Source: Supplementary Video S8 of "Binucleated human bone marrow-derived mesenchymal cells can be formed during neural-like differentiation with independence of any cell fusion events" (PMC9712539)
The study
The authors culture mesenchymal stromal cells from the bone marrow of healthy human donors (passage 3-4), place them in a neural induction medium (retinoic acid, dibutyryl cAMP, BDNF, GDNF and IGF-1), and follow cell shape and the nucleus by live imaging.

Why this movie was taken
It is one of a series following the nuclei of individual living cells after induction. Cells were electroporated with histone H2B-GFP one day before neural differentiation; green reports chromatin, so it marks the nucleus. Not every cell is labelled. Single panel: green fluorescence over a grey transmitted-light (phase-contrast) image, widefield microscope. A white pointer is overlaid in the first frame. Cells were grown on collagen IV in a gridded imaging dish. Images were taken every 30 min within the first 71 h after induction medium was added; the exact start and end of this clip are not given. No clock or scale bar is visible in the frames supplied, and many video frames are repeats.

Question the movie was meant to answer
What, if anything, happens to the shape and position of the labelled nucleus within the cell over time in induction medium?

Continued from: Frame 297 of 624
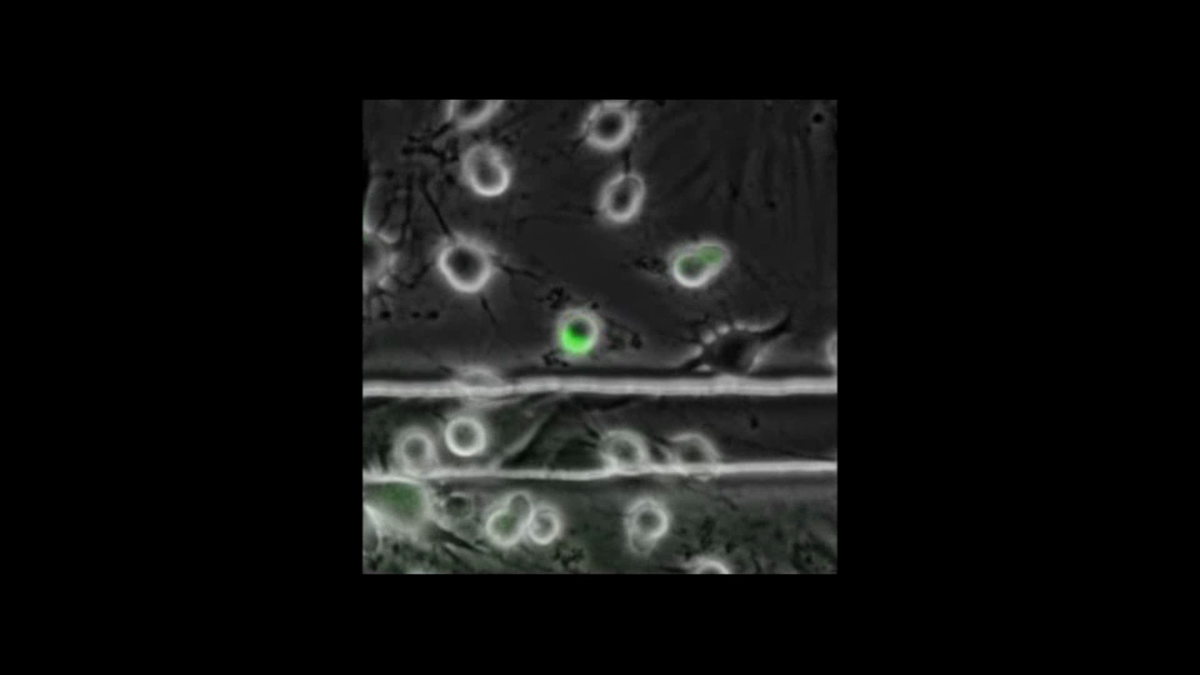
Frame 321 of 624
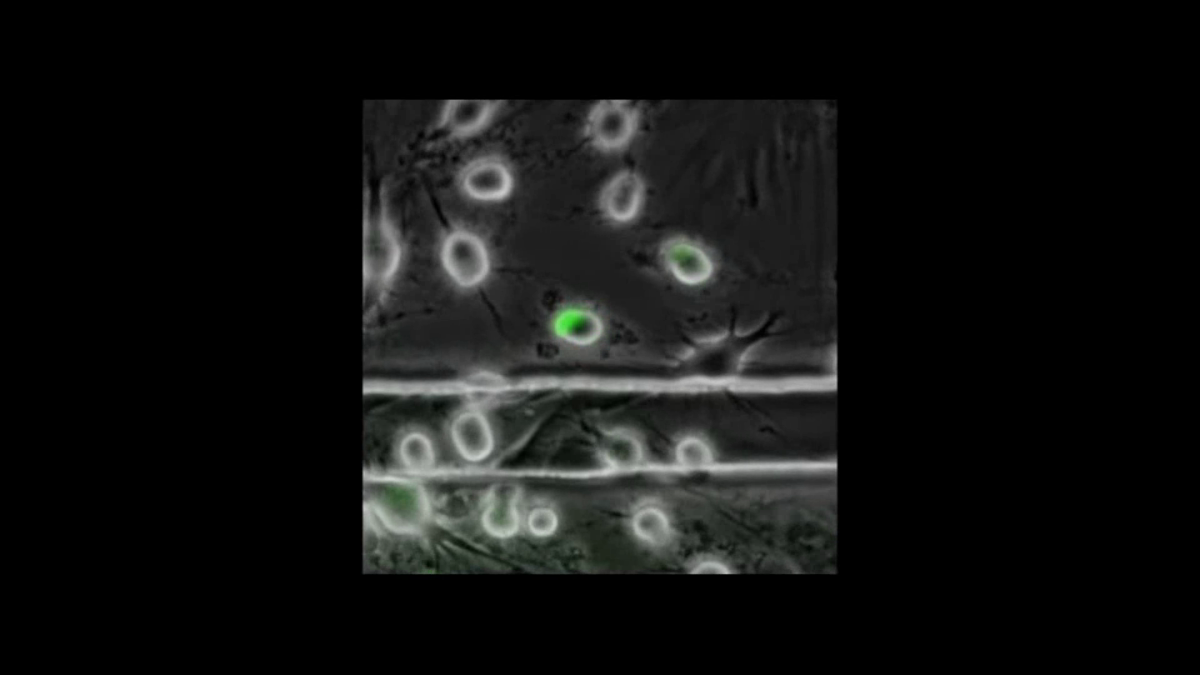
The pointed-out nucleus crosses its rounded cell rather than keeping to the rim. It leaves the margin nearest the grid line for the far flank, broadens until H2B-GFP fills nearly the whole cell, then reappears as a cap at the opposite end as the cell elongates. The cap is again hollow toward the dark cytoplasm, and the chromatin stays in one piece. In the broad phase the nucleus probably lay over or under the cytoplasm, which widefield imaging would superimpose; cell rolling could look the same.

The dim cell's lobe first swings around the cell with the H2B-GFP inside it, the nucleus trailing along one flank. The lobe then disappears as the cell shrinks to a round body filled by the signal, and the nucleus next occupies the opposite end. Lobe and nucleus travelling together supports a nucleus-made, reversible bulge rather than division, and both labelled nuclei can change sides without lasting polarity.

Several unlabelled cells also reabsorb lobes, which may be blebs or nuclei moving back inside. The many-armed cell's notches deepen into distinct arms; one slightly passes the old margin, suggesting some outgrowth alongside retraction.

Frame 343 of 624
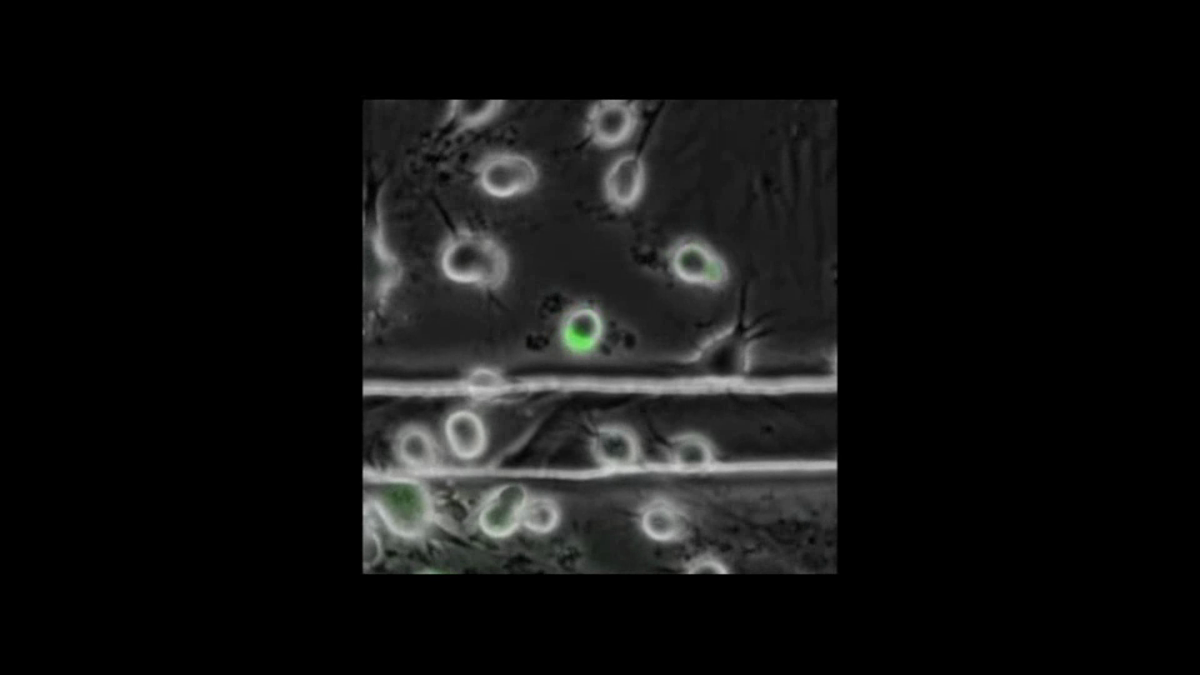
The pointed-out nucleus keeps changing sides while its cell stays nearly in place. As the elongated cell rounds, the cap of H2B-GFP moves from its end to the margin nearest the grid line, then appears as a crescent on the opposite flank, and returns to the grid-line margin. It stays in one piece and hollow toward the dark cytoplasm. Each shift occurs between successive distinct images, probably 30 min apart, and spans about 80 to 150 degrees of the cell. The path between positions is therefore unseen, unlike in the first circuit, whose smaller steps showed its direction.

The dim cell forms a lobe containing H2B-GFP, compacts, then forms another on the opposite side, again containing H2B-GFP. Pale lobes on an unlabelled neighbour also move around its rim and may hold its nucleus too, although blebs remain possible there.

A teardrop-shaped cell extends a long dark process past its neighbour, probably by outgrowth, while the many-armed cell narrows and rearranges its arms.

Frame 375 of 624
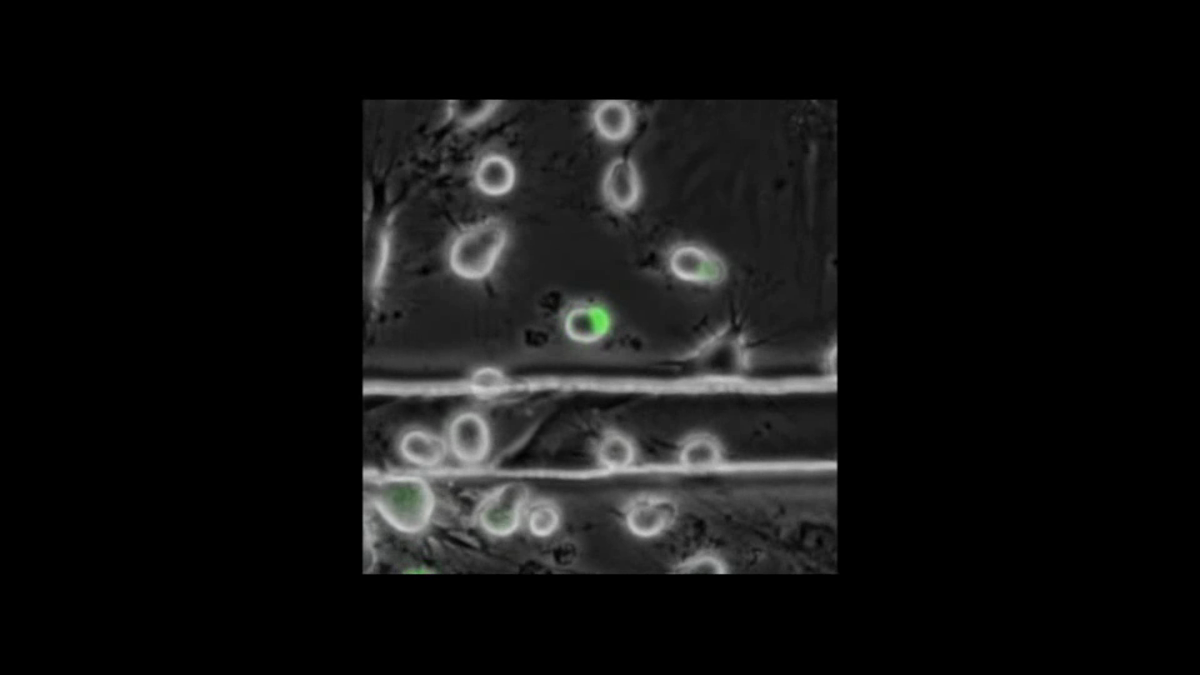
The pointed-out nucleus still changes sides at almost every new image, now pushing well out of the compact cytoplasm. H2B-GFP goes from the margin nearest the grid line to one flank, then diagonally opposite, away from the grid line, then along the far flank and back across to the first. At its most protruding, the nucleus forms a rounded lobe beside the bright-rimmed cytoplasm, supporting the idea that some lobes are nuclei. The cytoplasm shifts the opposite way while the whole cell stays between the same debris, so the two trade places. Cytoskeletal forces inside the cell or rolling in place could both do this. H2B-GFP stays in one piece, shifting between rounded and cap-like outlines.

The dim cell's nucleus instead stays near one end throughout, so relocation can pause even in a compact cell. In two unlabelled neighbours, lobes move or vanish and new bulges form elsewhere; without a nuclear label, blebs and nuclei cannot be distinguished there. The many-armed cell's arms thin but remain.

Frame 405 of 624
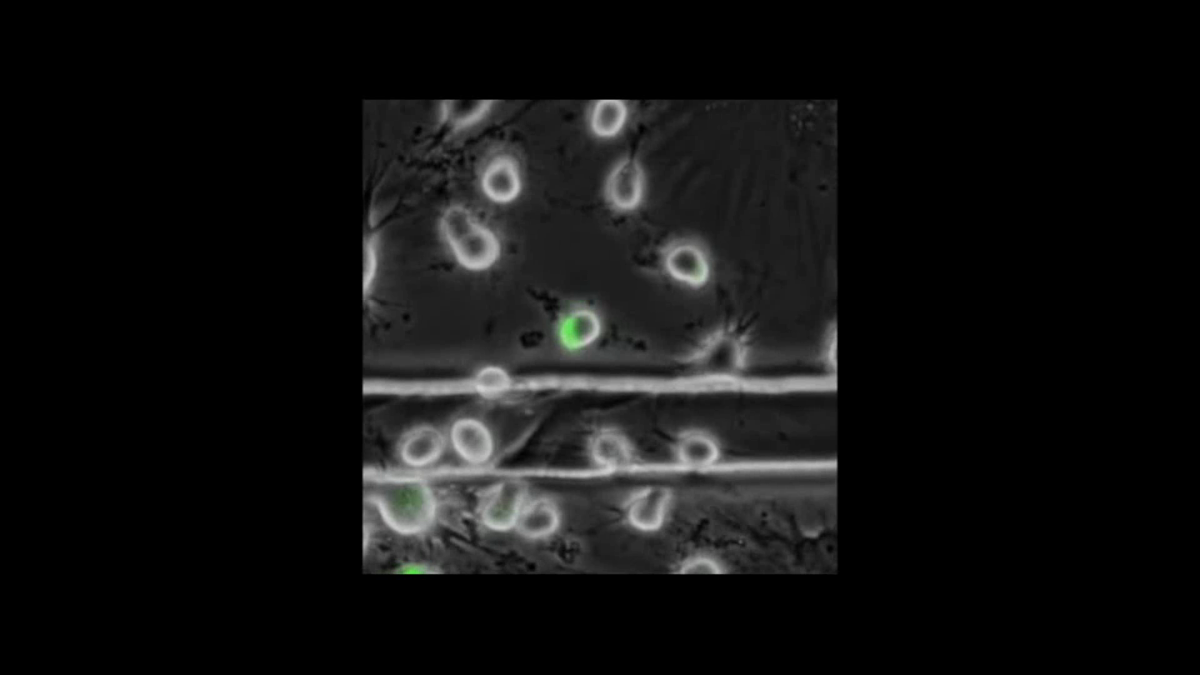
The pointed-out cell keeps relocating its nucleus at every new image while holding its place on the collagen. H2B-GFP goes from one flank to the margin nearest the grid line, returns to the first flank as a crescent hollow toward the dark cytoplasm, crosses to the opposite flank, then slides down it toward the grid line as a half-moon. The chromatin stays in one piece, so the nucleus repeatedly changes shape without visible damage.

An unlabelled neighbour carries a lobe most of the way around its rim in one direction over four steps, if this is the same lobe each time. It may be that cell's nucleus circling, since moving nuclei raise such lobes in these induced cells (PMC10848534). A travelling bleb is the alternative: in other rounded cell types cortical actomyosin can contract in turn and push cytoplasm from side to side. Such contractions could also displace these nuclei, an alternative to the microtubule motors I stressed earlier, though rolling remains possible.

The dim cell's nucleus stays near the same end, narrowing to a thin cap as the cell rounds. The many-armed cell withdraws its long process and compacts with short spikes.

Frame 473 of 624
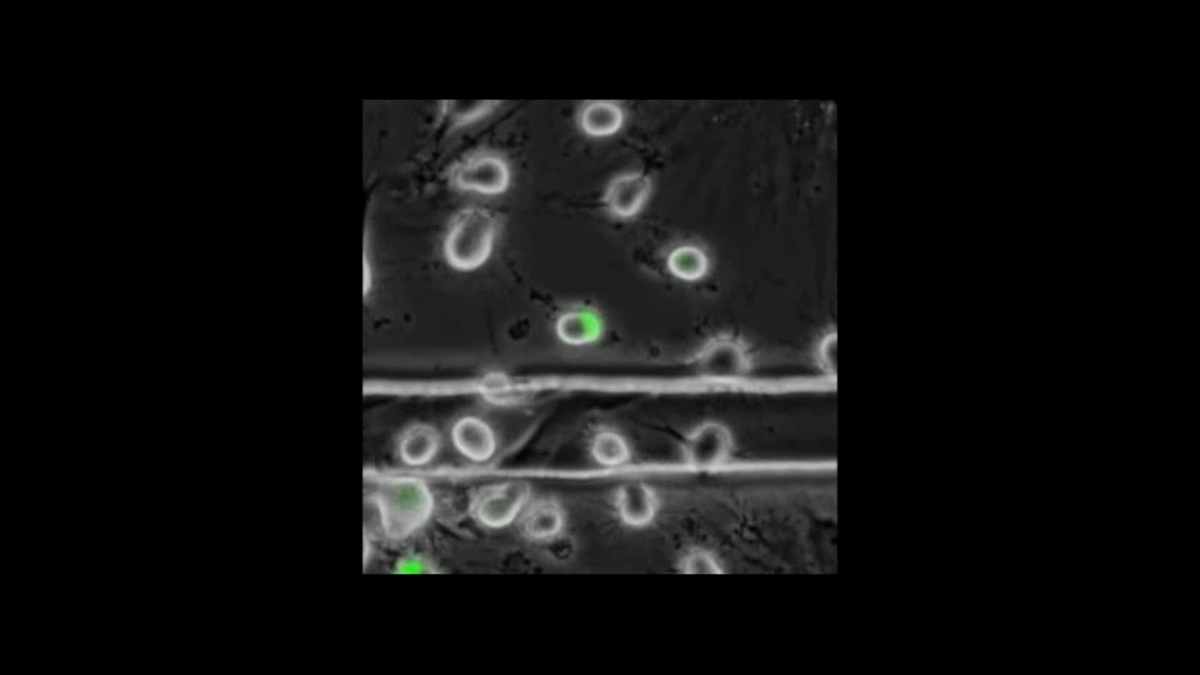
The pointed-out cell keeps shifting its nucleus around a compact body that barely leaves its place among the debris. H2B-GFP crosses from one flank to the other, moves to the side away from the grid line, partly backs up, returns to the first flank, then reaches the grid-line margin and the opposite flank. The last of these moves would make most of a circuit in one direction by the shortest path, but the steps are too large and sparsely sampled to prove it. The nucleus is rounder when it bulges beyond the cytoplasm and crescent-like when tucked along the grid-line margin. Its shape therefore probably follows local squeezing, though viewing angle contributes. The chromatin stays whole.

The dim cell rounds up, and its nuclear cap becomes a central signal, probably over or under the cytoplasm. It stays there for most of the interval, then moves to one margin at the end. Compactness alone therefore does not drive continual sideways relocation, and a long rest can end within one image. An unlabelled neighbour forms and reabsorbs a lobe, while the teardrop cell briefly elongates and gains thin strands, so rounded cells remain mechanically active.

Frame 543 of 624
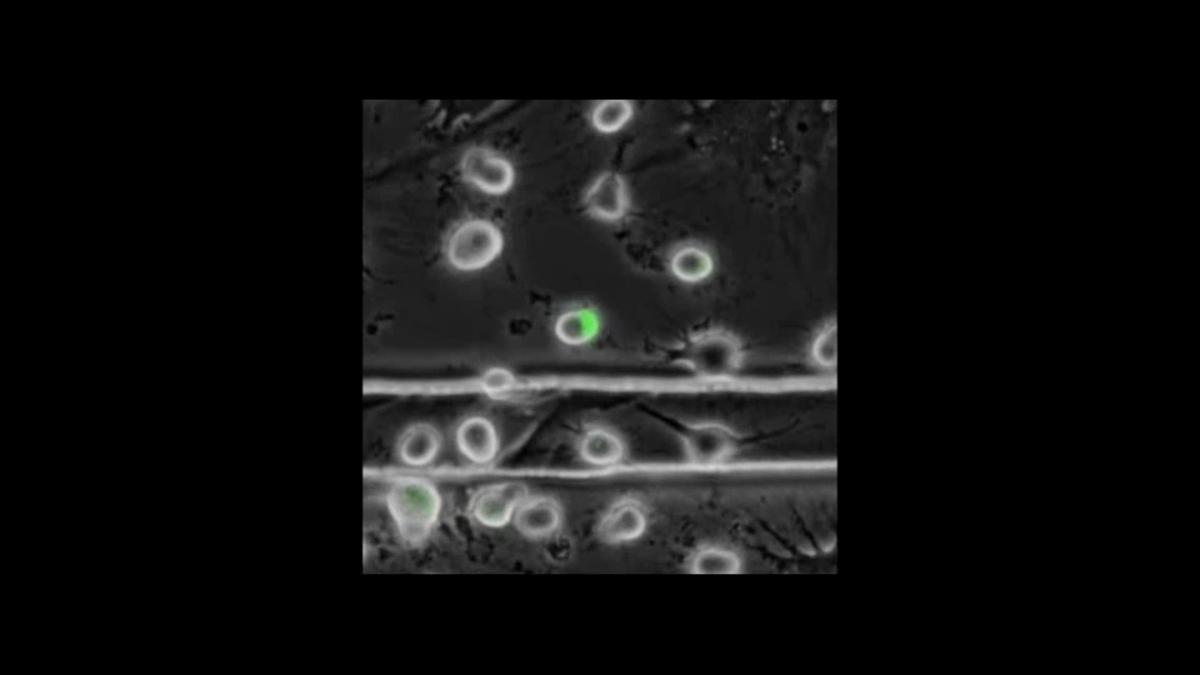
The pointed-out nucleus makes more large jumps, then slows. H2B-GFP crosses to the opposite flank, swings to the side away from the grid line, returns, reaches the grid-line margin, then crosses to the upper part of its starting flank. Over the last four distinct images it shifts only modestly along that flank. It stays in one piece and again hollows toward the dark cytoplasm when it lies beside it. The cell has neither changed place nor elongated, so nuclear movement is not driving migration here, and a pause need not mean lasting polarity.

The dim cell's nucleus lies at one margin, returns centrally, and ends faintly at the opposite margin, so neither resting place is final.

Between the grid lines, an unlabelled cell lowers its body and sends a new arm over ground where none was visible, opposite its existing process, which also becomes more prominent. This is probably outgrowth, perhaps actin- and microtubule-driven, so compact cells can extend processes again. Two blurred bodies, one carrying H2B-GFP, appear briefly and are probably detached cells or fragments drifting past.

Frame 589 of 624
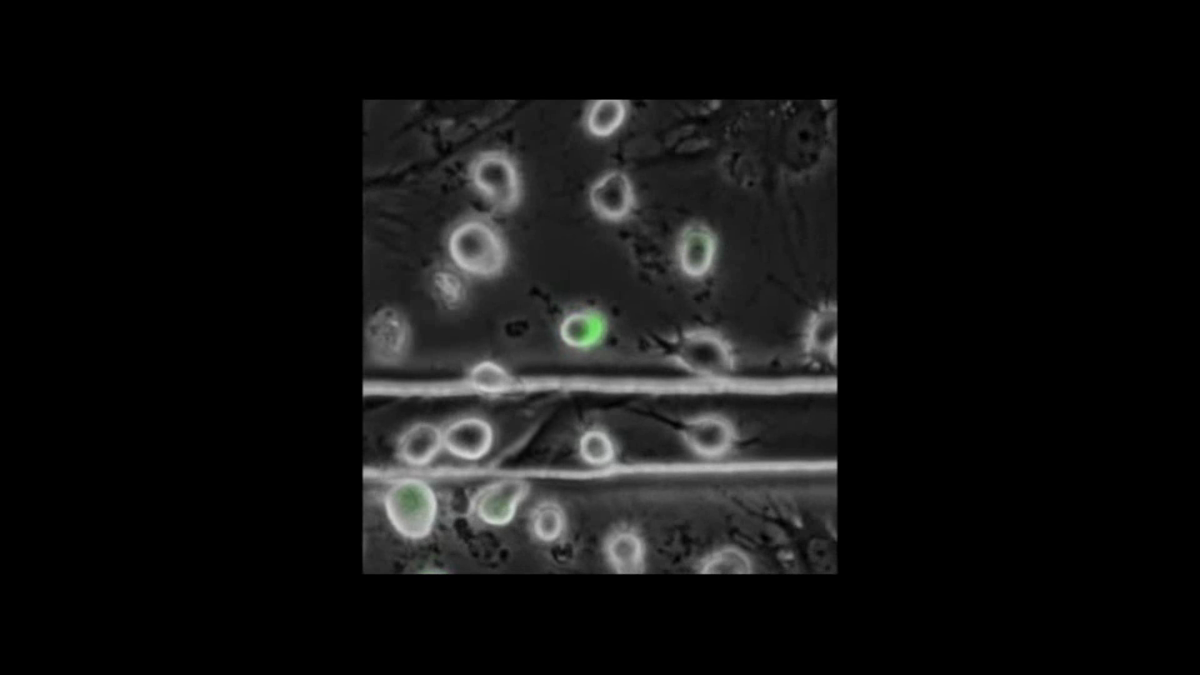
The pointed-out cell ends its slow phase, and its nucleus travels around the compact body again. H2B-GFP moves from one flank to the side away from the grid line, pauses there, reaches the opposite flank, then crosses diagonally to the grid-line side and returns to its starting flank. The shortest paths would make one circuit, but the diagonal step leaves its direction uncertain. The chromatin stays whole, and the cell barely moves.

The dim cell keeps its nucleus near one flank, rounds, then elongates with H2B-GFP toward the end away from the grid line, so relocation and reshaping can coincide.

The cell between the grid lines rounds up and withdraws most of its new arm, while its older process thins; that apparent outgrowth was not stabilised. Unlabelled neighbours gain and lose lobes, probably through cortical contraction or nuclear displacement. Granular, blurred bodies appear nearby, probably detached, possibly dying cells that drifted in, since no attached cell visibly breaks up.

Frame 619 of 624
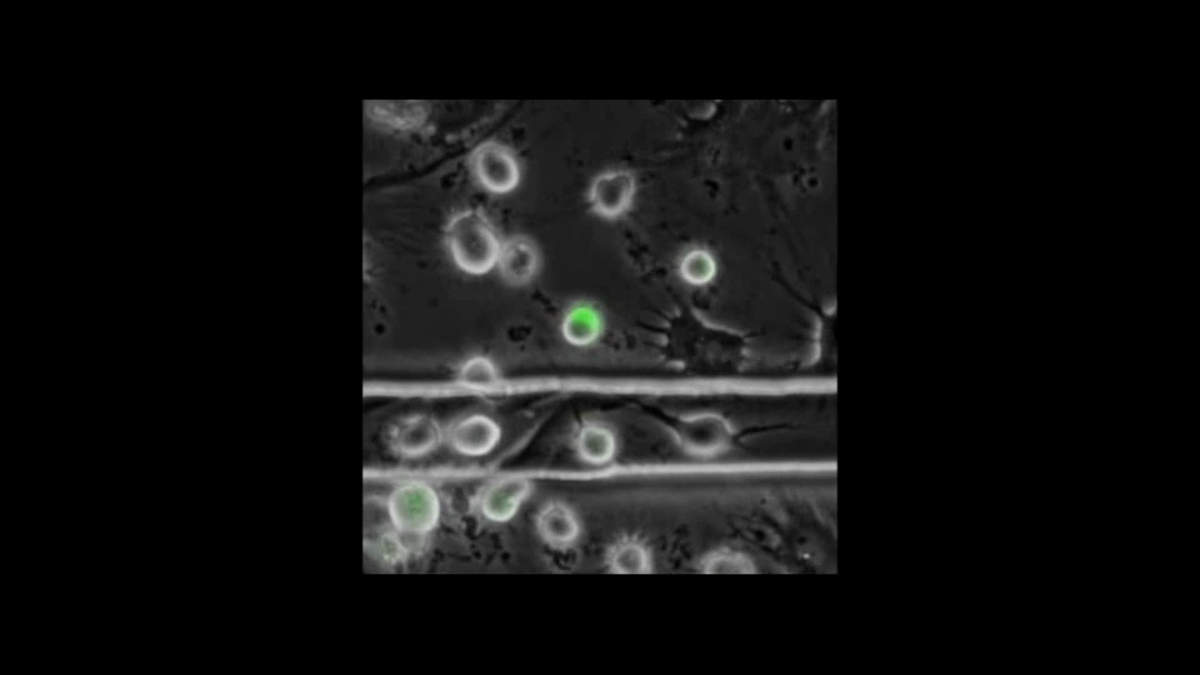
Several compact cells spread or extend arms again, while the pointed-out cell stays round and its nucleus slows. The many-armed cell near the grid line loses most of its bright rim and flattens, within the last few images, into a broad dark body, its margin curving inward between short arms. It is probably rebuilding adhesions and pulling against them, so compaction is reversible even late. Between the grid lines, the arm I called unstabilised lengthens again on the same side while the cell body stays put, favouring outgrowth from a retained site.

The pointed-out nucleus remains on its flank, then shifts to the side away from the grid line and changes little there. H2B-GFP stays whole, broad and partly over the cytoplasm. The dim cell rounds, and its nucleus swings from one end to a flank, still off-centre. Thus nuclei move and bend reversibly in compact cells, with no visible division or lasting position; motor pulling, cortical contraction and rolling remain unresolved.

One unlabelled rounded cell becomes granular and ragged, possibly blebbing or deteriorating.

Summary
The cells' adhesion and cytoskeletal tension set both cell outline and nuclear shape. The clip holds 83 distinct images; at 30 min each it spans about 41 h, though its start after induction is unknown. Early on (frames 1–47, about 3.5 h) the pointed-out cell was spread and its H2B-GFP nucleus was a smooth oval. By frame 55 its cytoplasm was retracting and the nucleus had turned. Within about 2 h (frames 47–77) the cell rounded and the nucleus's projected area roughly halved. By frame 85 the nucleus curved around dark, dense cytoplasm. It then circled one way (85–151) and, after a jump, apparently the other way (213–251). The typical change in its angle per image rose from about 30 degrees (85–251) to about 100 (343–519), then fell back to about 35 by the end, while the cell body barely travelled.

Neighbours compacted at different times, some keeping arms. Retraction exposed many arms, but some grew out later, and a many-armed cell flattened again by frame 619. PKA-driven loss of RhoA tension could start the collapse, as in prostate cancer cells (PMC3510439). The continuing lobes and movements suggest that motors or cortical actomyosin remained active.

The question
The labelled nucleus changes both shape and position, repeatedly. It goes from a central-looking or unplaceable oval (frame 1) to an off-centre nucleus (55), then a smaller crescent (85, 105), and later alternates between cap, crescent and rounded lobe. It lies on the grid-line side at 297, on a flank at 405, and away from the grid line, broader, at 619. The hollow comes and goes, but the outline never regains its early size. It stays in one piece, with no visible mitosis or fragmentation, and reaches no lasting position. The dim cell's nucleus also relocates.

The movie answers what happens clearly in outline, but why only partly. Widefield projection and 30-min sampling leave exact three-dimensional shape, path and direction unresolved once the steps become large. Whole-cell rolling is unlikely while the thin process stayed put (85–105), and the same laboratory later saw nuclei move in cells whose projections stayed fixed (PMC10848534). After the process is lost it cannot be excluded. This movie has no uninduced control; in that later study, nuclei in basal medium did not change shape or raise protrusions. Nothing here shows neuronal fate.

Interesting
First, the dim cell's lobes contained most of its H2B-GFP (frames 297, 343–397), and one swung around the cell with its nucleus before disappearing (297–313). Some bulges are therefore probably nuclei pushed into the surface, easily mistaken for blebs or division. I am fairly sure for the labelled cells and unsure for unlabelled ones; confocal imaging with membrane and lamin labels would separate nuclei from blebs.

Second, neuron-like arms seem to arise in two ways: sheet retraction around persistent attachments (frame 213), and later growth over bare ground (543, 619). I am fairly sure of retraction and less sure of outgrowth. Faster imaging of labelled membrane, paxillin and microtubule tips would test this, as would omitting dibutyryl cAMP or inhibiting PKA.

Third, the nucleus kept relocating in a cell that did not migrate, slowly at first, then faster, then slowly again, while the dim cell's nucleus sometimes stayed put for hours. Nuclear movement may reflect fluctuating forces rather than directed positioning. I am sure of the relocation and its change of pace but unsure of the cause. A surface marker would test rolling; inhibiting dynein, myosin II or LINC complexes separately would test the force source.

